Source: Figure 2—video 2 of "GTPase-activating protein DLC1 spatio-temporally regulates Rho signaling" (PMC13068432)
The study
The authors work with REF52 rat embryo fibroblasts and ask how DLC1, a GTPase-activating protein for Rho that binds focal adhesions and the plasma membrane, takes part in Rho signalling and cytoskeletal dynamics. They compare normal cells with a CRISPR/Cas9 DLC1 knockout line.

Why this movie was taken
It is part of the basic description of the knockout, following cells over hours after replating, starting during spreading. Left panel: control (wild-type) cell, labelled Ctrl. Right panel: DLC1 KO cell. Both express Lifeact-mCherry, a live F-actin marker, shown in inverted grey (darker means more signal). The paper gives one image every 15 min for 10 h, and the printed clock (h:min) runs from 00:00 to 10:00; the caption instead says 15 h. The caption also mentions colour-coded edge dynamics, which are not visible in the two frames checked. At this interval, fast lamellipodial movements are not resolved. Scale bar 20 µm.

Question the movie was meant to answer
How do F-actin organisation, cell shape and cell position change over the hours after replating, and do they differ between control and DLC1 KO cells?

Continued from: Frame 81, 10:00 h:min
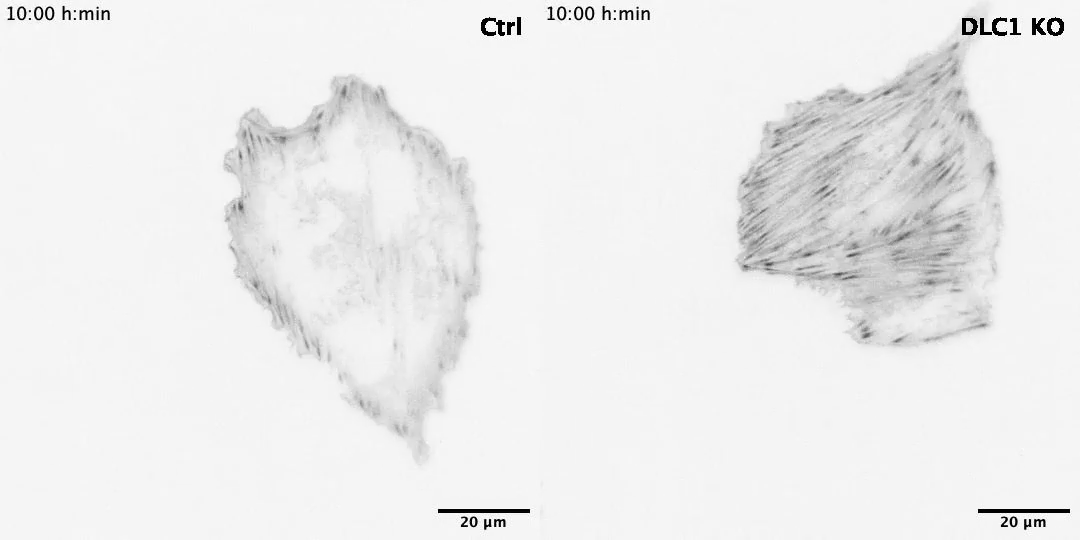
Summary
Spreading fibroblasts extend actin-rich edges while Rho-driven assembly and myosin II, in general, build stress fibres that pull on adhesions. Movement requires protrusion on one side and release on the other. Lifeact reports only the F-actin here.

At 00:00 the control cell was round, about 55 µm wide, with thin central fibres. It broke symmetry by retraction (00:45–01:45), and these fibres largely disappeared by 02:00. It translocated at about 7 µm/h at first (01:45–02:30), slowing to about 2 µm/h by 06:00, advancing one margin and shedding attachments opposite. Its area shrank slightly until 03:15, then grew by over a third. It became multipolar (07:15) and ended tapered, with bundles mostly at its edge.

The knockout cell began smaller, with thick peripheral bundles, and gained about half its initial area by 03:00. Its bundles became long parallel arrays, which separated, met in a V (03:30) and partly dismantled (04:45). From 05:00 opposite corners stretched its span from about 55 to 75 µm by 08:30, one tip reaching the limit of the field at 10:00, while its body stayed nearly in place. It kept remodelling its edge and released one attachment by 10:00.

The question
The movie answers this partly. It clearly shows that these two cells differ. The control loses most of its initial central fibres by 01:45–02:00, more than uniform dimming can explain, shifts about 23 µm overall, nearly all by 06:00 (compare 00:00, 04:45 and 10:00), and tapers. The knockout keeps dense, multidirectional stress fibres throughout (01:45, 04:45, 07:15, 10:00) and elongates between corners with little displacement of its body. Its edge and arrays still turn over, so it is not frozen.

The movie cannot attribute this to DLC1. It shows one cell per genotype, the cells differ at the start, focus may vary, and Rho activity, adhesions and force are unlabelled. Two companion movies of other cells also show more bundled actin across the knockout centre, and one shows a higher RhoA biosensor ratio there. Rescue and many cells are still needed.

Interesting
1. The knockout holds one corner within about 1 µm from about 05:45 to 10:00 while fibres converge there, whereas several control rear corners fail in succession. In endothelial cells, a GAP-dead, dominant-negative DLC1 produces long-lived stationary adhesions (PMC11112125), so loss of DLC1 might prolong loaded adhesions. Confidence is low: other knockout attachments released, and the control also held one lateral point from about 07:00. Paxillin lifetimes and traction force, with wild-type and GAP-dead DLC1 rescue, would test it.

2. A knockout actin focus slides nearly 3 µm inward between 08:45 and 09:45, gaining actin, then vanishes with its long fibre by 10:00 as the point is cut back about 8 µm. The fibre was still attached while the focus slid, which favours a slipping adhesion over initial fibre breakage, but the final step falls between frames. Imaging vinculin and actin every few seconds, laser cutting and mild ROCK inhibition could separate these.

3. The control moves fastest as its central fibres disappear. New fibres along its long axis, across its direction of travel, appear from about 04:30 and sharpen by 05:30, as it elongates and slows. Low central tension might permit movement, and the new fibres might redirect polarity or simply follow the new shape. Confidence is low because timing alone cannot separate these and focus affects faint fibres. A Rho biosensor, myosin label and endpoint phalloidin, followed by local Rho activation, would test this.

